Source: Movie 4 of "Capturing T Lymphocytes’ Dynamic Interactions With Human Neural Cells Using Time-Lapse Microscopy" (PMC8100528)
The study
The authors co-culture activated human CD8 T cells with primary human fetal astrocytes or neurons, film them live, and track individual T cells. Some neural cells are first given the inflammatory cytokine IL-1β.

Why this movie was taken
It is a representative view of the IL-1β-treated astrocyte condition; a companion movie shows untreated astrocytes. The treatment is taken from the file number and legend; nothing in the frames labels it. Astrocytes (magenta, Cell Tracker Orange-CMRA, mostly cytoplasmic) received IL-1β at 20 ng/mL for 24 h and were washed. CD8 T cells from a healthy donor, activated for 5 days with anti-CD3/anti-CD28 and labelled with CFSE (green), were then added at 4 per astrocyte and left 10 to 15 min to settle. Single panel: a 3D view of a spinning-disc confocal stack (21 z-slices, 40x, deconvolved), one stack per minute for about 2 h; clock in minutes at lower right. Gridlines 20 µm.

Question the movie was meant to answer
How do the T cells move, change shape and contact the astrocytes over about 2 h?

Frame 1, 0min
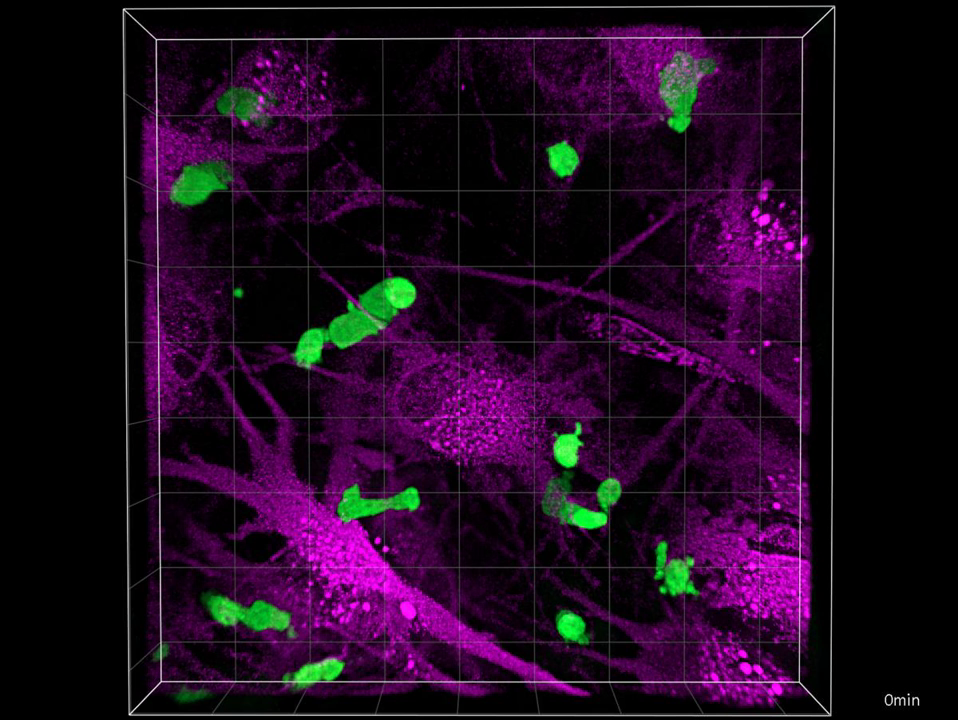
Activated human CD8 T cells have just settled onto a layer of astrocytes, and many are already polarised, as expected of T cells primed for five days to crawl and search. In such cells, actin pushes out a leading edge while myosin contracts the rear uropod, and integrins such as LFA-1 can grip ligands on the surface beneath. IL-1β is known to raise adhesion molecules and chemokines in astrocytes, so the movie probes how T cells travel over, and hold on to, an inflamed glial surface. The T cells were stimulated through CD3/CD28, not with an astrocyte antigen, so contact need not mean antigen recognition.

The astrocytes are large and flat, with long crossing processes; CMRA fills their cytoplasm, concentrates in granules that are probably vesicles, and leaves a dim oval, likely the nucleus, in the central cell. The CFSE-labelled T cells range from compact, about 8-10 µm, to a dumbbell some 20 µm long touching the bright astrocyte's soma. Others extend short protrusions, and a chain of several cells lies along and beneath a thin astrocyte process. Some T cells look veiled by astrocyte signal, suggesting they lie partly under it. A single frame cannot yet separate crawling cells from anchored ones.

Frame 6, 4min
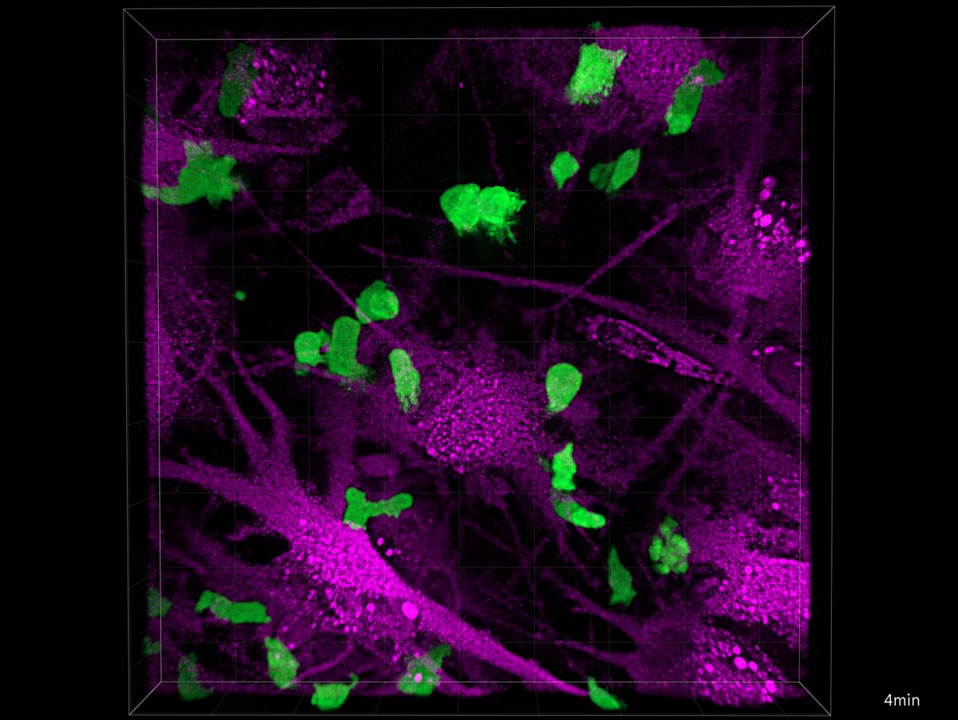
The T cells separate into two behaviours: some crawl or reshape within a minute, while others stay anchored. T cells are also still arriving, so settling was not complete at 0 min as the first note implied. A touching pair, absent at 3 min, sits in a gap between astrocytes at 4 min, one cell fringed with fine protrusions. With no visible path across the layer, they probably sank from the medium and are probing the surface with actin-driven extensions. Another newcomer, beside the chain at 3 min, has elongated along the edge of the central astrocyte by 4 min.

The dumbbell cell, by contrast, keeps one end on the bright astrocyte's soma while that end branches, which suggests adhesion with active remodelling. A chain cell likewise turns and spreads a ragged foot near its starting place. The astrocytes barely change, so the T cells are doing the moving. Integrin grip on IL-1β-induced ligands could explain the holding, but four minutes cannot show that, or whether contact involves recognition.

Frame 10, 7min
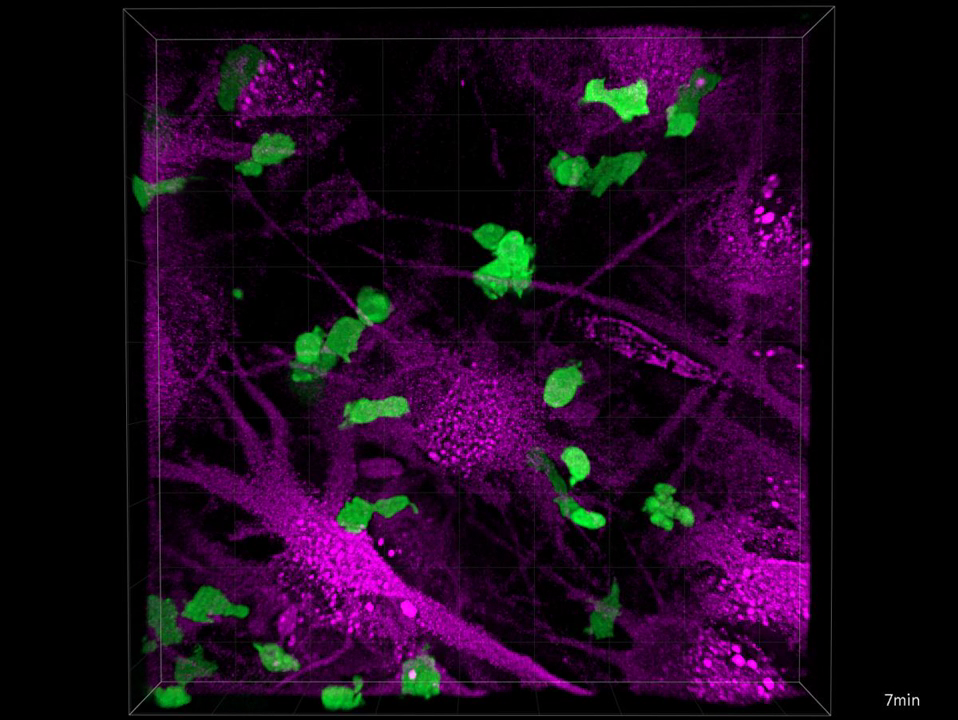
The newly landed T cells have begun to travel and make contacts on the astrocyte layer, while the anchored cells keep their footholds. The touching pair shows a third, dimmer member by 5 min. By 7 min the group has shifted about 15 µm, roughly 5 µm/min, until it straddles the long astrocyte process, with ragged, probably actin-rich edges. Chance meeting, adhesion or guidance along the process could each explain this. Process signal crosses the lower cells, so they may lie partly beneath it.

The T cell at the central astrocyte's edge has turned and crawled some 10 µm away from the soma, so that contact was brief. Near the layer's far edge, an apparent single large cell resolves into two T cells that part.

By contrast, the dumbbell stays on the bright soma; its narrow waist now leaves open that it is two touching cells. One lobed T cell shifts about 10 µm by 5 min; its blebs could reflect amoeboid movement or early injury. The astrocytes still barely change.

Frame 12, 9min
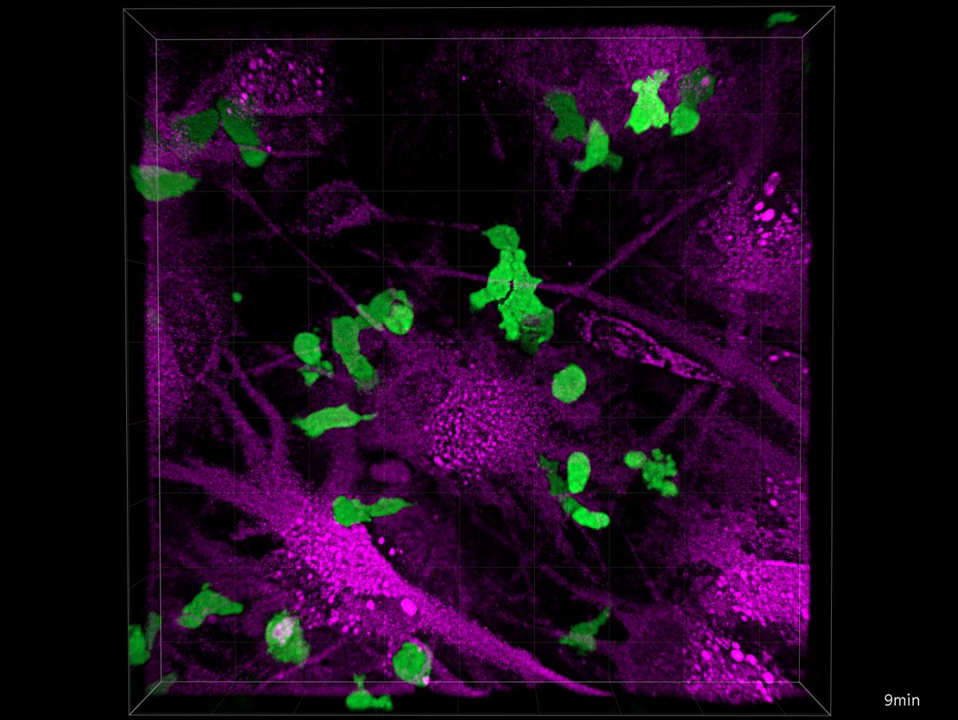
The T cells at the long astrocyte process now spread out instead of travelling as a group. By 8 min the compact cluster opens into elongated cells with a cleft between two of them, and a dimmer, perhaps additional cell appears at the end nearest the central astrocyte. By 9 min the chain spans about 34 µm, up from 20, while its opposite end stays at the tip of a thin process. It extends across the long process, which weakens guidance along it; adhesion plus actin-driven spreading fits better.

The T cell leaving the central astrocyte covers another 12 µm or so, its thin tail, probably the uropod, pointing back toward the soma. The dumbbell holds its foothold. The lobed cell breaks into more small blebs, making injury or apoptosis likelier, though it still shifts and no death marker is present. Another T cell moves onto a CMRA-bright body; overlap, contact and uptake look alike here.

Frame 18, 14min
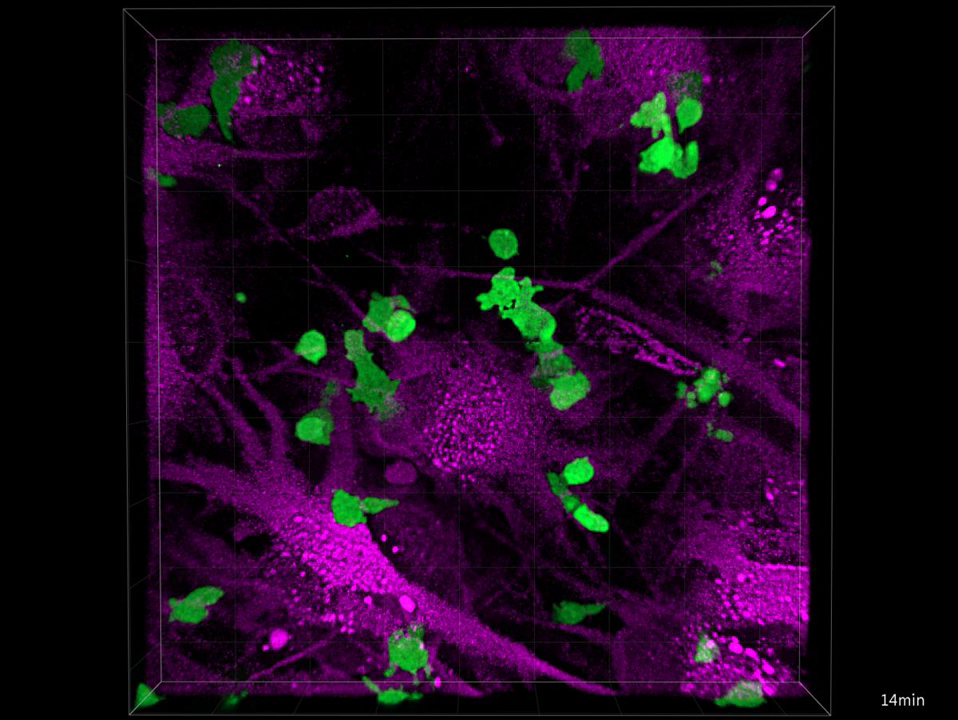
The T cells keep exchanging partners rather than forming one fixed cluster. At one end of the chain across the long process, a T cell thins its link, rounds up and separates by 14 min. At the other end, a dimmer T cell crawls about 10 µm and meets the round cell beside the central astrocyte by 13 min. That neighbour also becomes angular, so actin remodelling in both cells probably closes the gap. Near the far edge, another T cell joins a separate group, while its former neighbour moves onto an astrocyte soma.

The T cell that left the central astrocyte shortens and rounds, pausing its crawl, while the dumbbell stays anchored. The lobed cell moves roughly 25 µm, mostly in one jump, and detached bodies appear nearby. Apoptotic fragmentation with passive drift now fits better than crawling, though no death marker confirms it. The CMRA-bright body remains after its T cell leaves, arguing against uptake of the whole body.

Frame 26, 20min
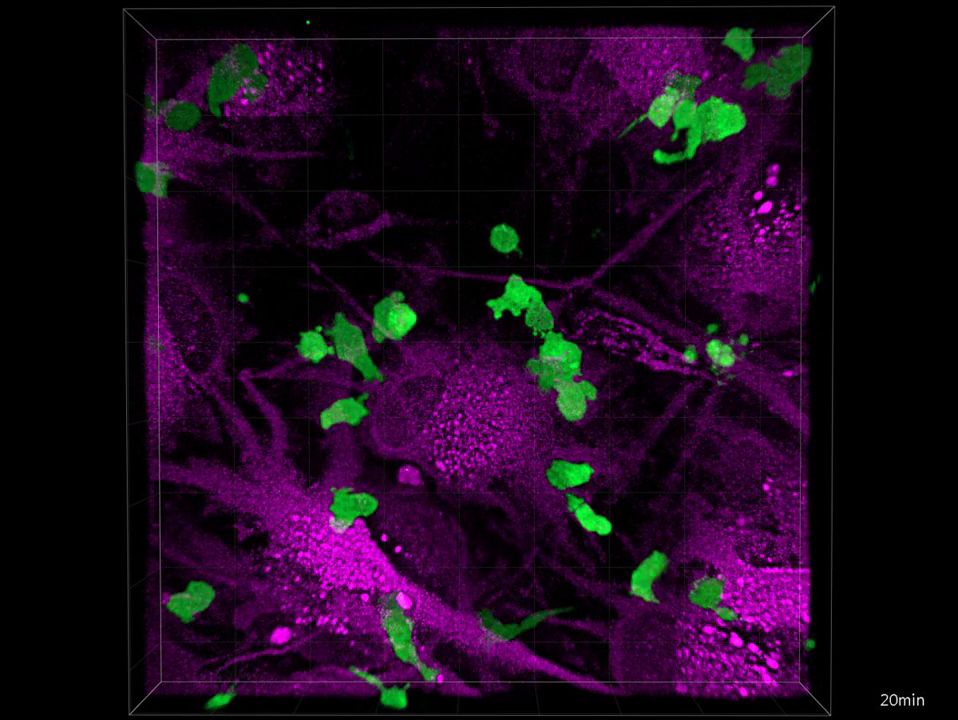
The T cells now show fast crawling alongside persistent anchoring. Two cells on the granule-rich astrocyte near the field corner each travel about 25 µm, mostly after 17 min: one leaves the granular soma, the other reaches its edge. Occupying a soma therefore need not mean arrest. Another T cell stretches to about 25 µm as it crawls toward the bright astrocyte's long process, trailing a thin tail, as expected when the front advances before the uropod releases.

In the far-edge group, one T cell curls, then spreads a broad body away from a hooked tail, so adhesion probably still holds its rear. The chain thins into a pair and a compact cluster by 18 min, joined at most by a narrow bridge. The dumbbell retracts its extension but keeps its foothold; no partner separates, which favours one cell.

The lobed cell remains fragmented and a detached piece drifts off, strengthening the apoptosis reading. The astrocyte somata hold their positions, but the bright astrocyte starts to draw in one of its paired arms: the arm ends bluntly by 20 min, several micrometres short of where it reached at 10 min.

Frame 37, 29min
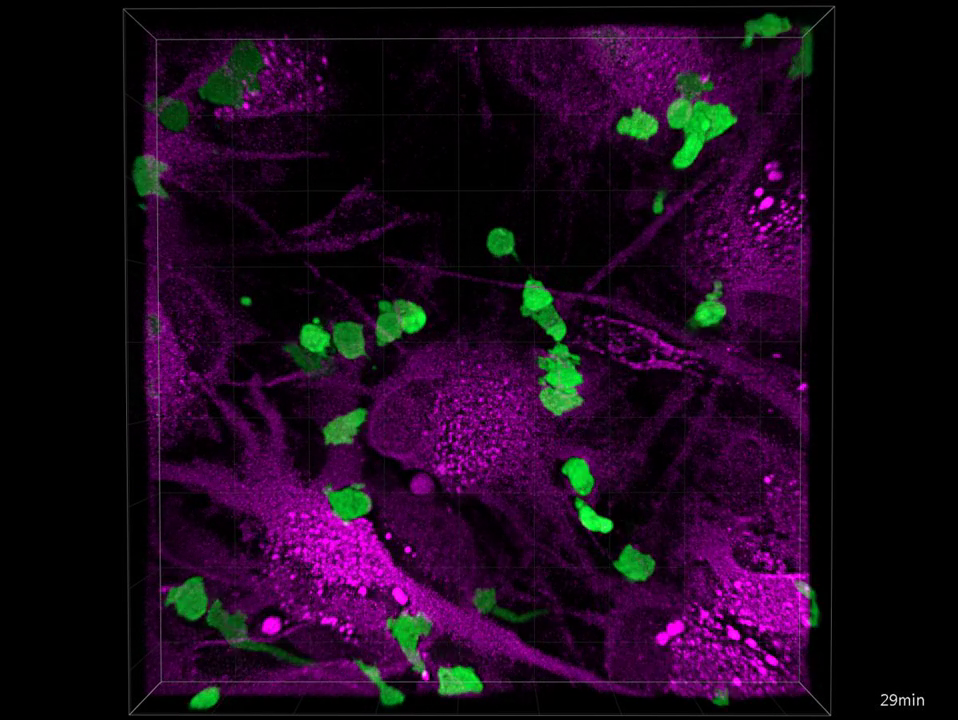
The T cells travel across occupied somata while neighbours stay anchored. One leaves the edge of the granule-rich astrocyte near the field corner after 22 min, mixes with its CMRA signal from 23 to 28 min, and reaches the field edge about 25 µm away by 29 min. It crossed over or under the soma without a long stop; this view cannot say which. The other fast cell there rounds and nearly pauses. Near the bright astrocyte, a newcomer stretches to about 30 µm with a thin trailing tail, probably a uropod still gripping.

In the far-edge group, a T cell separates by 26 min, moving the way its spike pointed, so that spike was probably exploratory. The hooked "tail" thickens into a stout lobe, which weakens the earlier reading of it as an adherent rear; it may be a front or a second cell. The chain keeps a narrow bridge until about 27 min, then tightens into two compact groups. The dumbbell holds its place. The lobed cell drifts about 10 µm among fragments, still consistent with apoptosis.

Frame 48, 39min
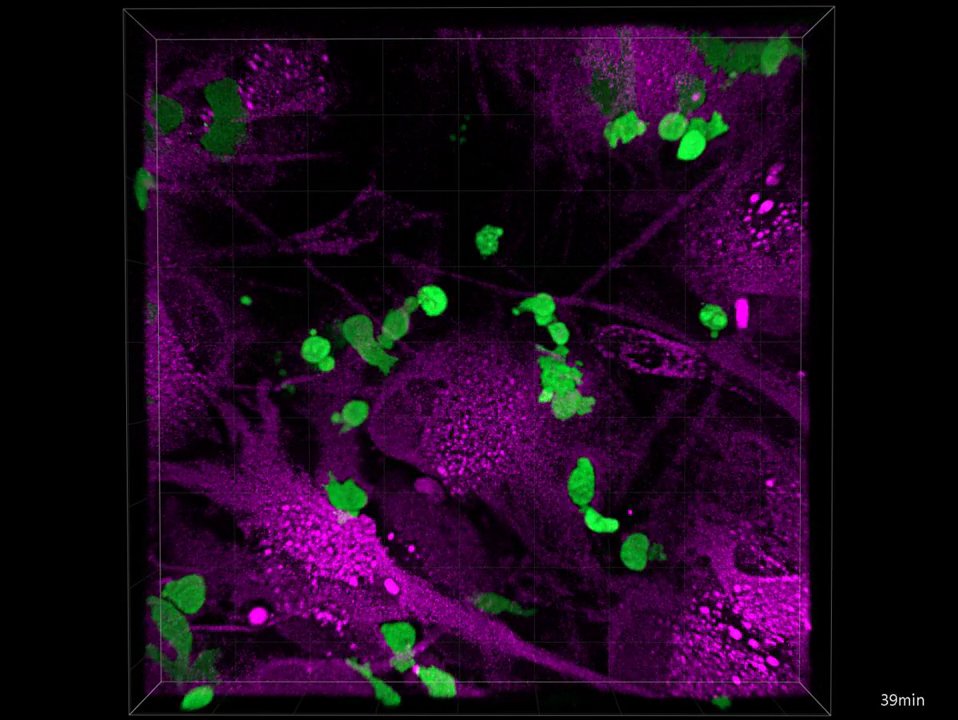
Most T cells now hold their ground and remodel, while a few crawl to new partners. In the far-edge group, the stout lobe compacts into a separate oval cell by 34 min, so it was a second T cell rather than a tail or front. Near the bright astrocyte, the stretched newcomer still trails a long tail at 33 min, then draws it in and curls against its neighbour by 34 min, consistent with uropod release. Beside the central astrocyte, a dim T cell elongates until it touches the next. The dumbbell and the chain's cluster keep their places, the cluster with ragged, probably actin-driven edges.

The isolated round T cell beyond the long process loses its thin tether by 30 min and turns knobbly without travelling; blebbing from a pause or early injury could explain this. Dim CFSE signal also spreads across the far-edge astrocyte's soma, over or under it.

A CMRA-bright body appears to leave the granule-rich astrocyte and travels about 85 µm, roughly 8-9 µm/min. An unlabelled motile cell may carry it. Free debris in a local current is as likely, because adherent T cells nearby would stay put in a weak flow.

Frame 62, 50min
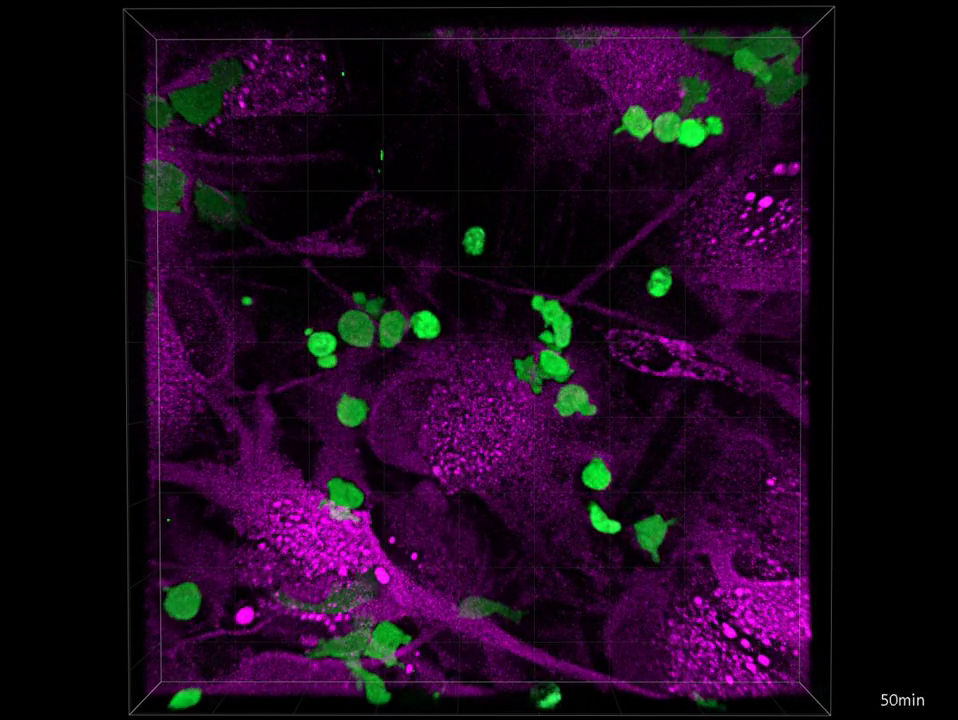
The T cells loosen several contacts while others keep crawling, so touching is reversible even among cells that stay put. Beside the central astrocyte, the compact cluster opens: a dim cell spreads a ragged, probably actin-rich edge toward the granular soma, while the lowest cell, still touching intermittently until 48 min, stands clear by 50 min. Further along, an elongated T cell rounds up and leaves its hooked neighbour by 46 min. The dumbbell does the opposite: its overlap with the bright soma widens from about 9 to 24 µm² between 40 and 49 min, so it probably pushes a foot onto, under or into that astrocyte.

Near the field corner, a T cell flattens and crawls about 40 µm to the bright astrocyte's margin, mostly by 46 min. Its dim, CMRA-mixed signal suggests it is thin and perhaps partly beneath that astrocyte. The dim CFSE over the far-edge soma moves toward the field edge and largely clears by 46 min, favouring a T cell in transit over dye transfer.

The CMRA-bright body changes shape and course, covers some 30 µm in its fastest step, and leaves at the far edge by 49 min. Such bursts fit drift in a current at least as well as a motile carrier.

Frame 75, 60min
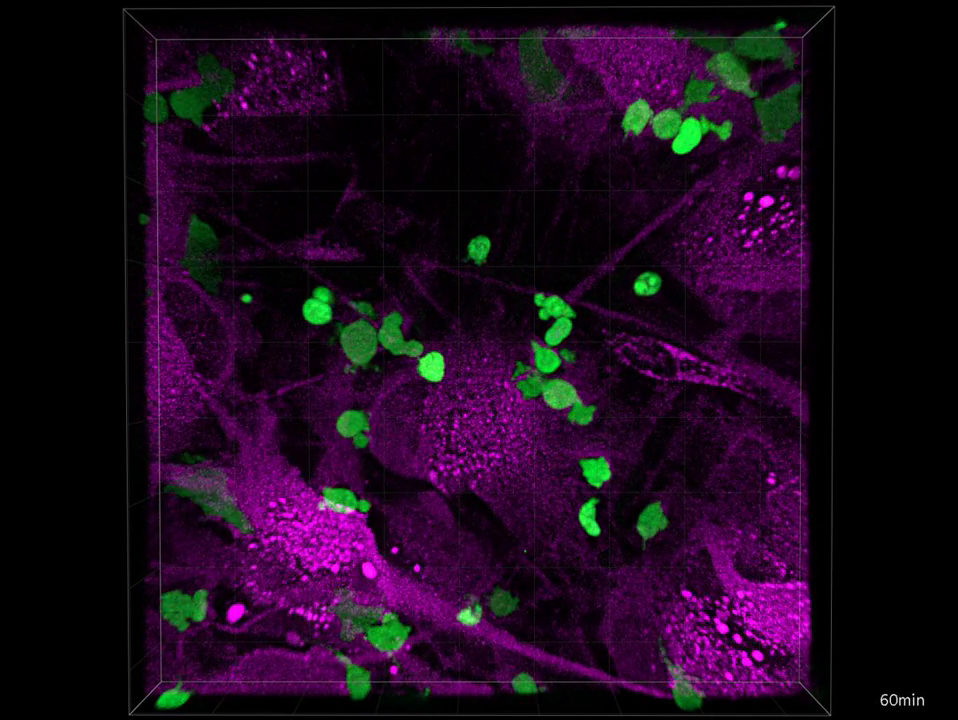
The T cells can cross an entire astrocyte soma while neighbours stay anchored. The flattened, dim T-cell signal at the bright astrocyte's margin spreads into the granular soma by 51 min, forms two patches with a thin curved rim at 53-55 min, then separates. One patch emerges on the opposite flank, roughly 40 µm away by 60 min; the other lies near the starting margin, so two T cells were probably involved. Astrocyte granules show through, and CMRA signal falls by about 10-25% where these cells lie, whereas a bright T cell on the far-edge soma at 5-10 min left CMRA unchanged. The dim cells therefore seem to displace astrocyte cytoplasm, favouring passage beneath or within the soma, though depth is not resolved. T cells crawling under endothelium also flatten (PMC5810271). The dumbbell holds its place on the same astrocyte, so anchoring is a cell-by-cell state.

Another T cell travels about 30 µm to the bright astrocyte's long process. Beside the central astrocyte, the lowest cell regains its neighbours from about 55 min, so the earlier separation was temporary. The hooked cell resolves into two bodies at 60 min, probably a closely apposed pair. Across the soma, a large T cell extends a ragged foot by 57 min and largely withdraws it, consistent with actin-driven probing.

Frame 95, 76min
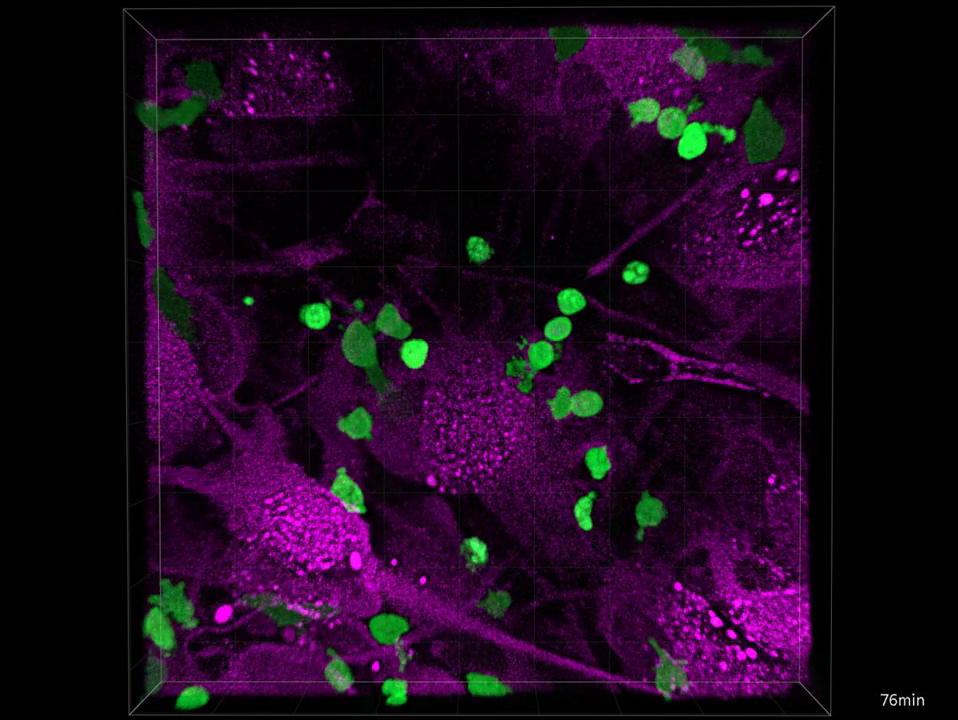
The T cells still mix anchoring with probing, but the glial layer now gives way abruptly: the thin astrocyte process that met the long process at the head of the chain lets go between 67 and 68 min. Its tip springs back roughly 6-7 µm in one step, brightens and then stays put. The chain's end T cell spreads across that junction at 67 min, just before release, then smooths from lobed to round. T-cell pulling, glial contraction or lost adhesion could each explain the release; the timing makes pulling plausible but does not show it. The bright astrocyte's paired arms also shorten further. Lower down, two T cells leave the chain by 68 min and regroup as a pair.

Beside the central astrocyte, the large T cell extends a foot again from 66 min. This time it lengthens to 76 min, its dim tip merging with astrocyte signal, probably a thin lamella sliding over or under the soma. The dim T cell that crossed the bright soma crawls on to the field edge; the second one, at the starting margin, slips back in by 67-68 min and then flattens along it. Another crosses the bright astrocyte's process, moves about 16 µm by 66 min, then stalls as its CFSE hollows into a crescent, suggesting vacuolation or injury. The dumbbell pivots but holds on.

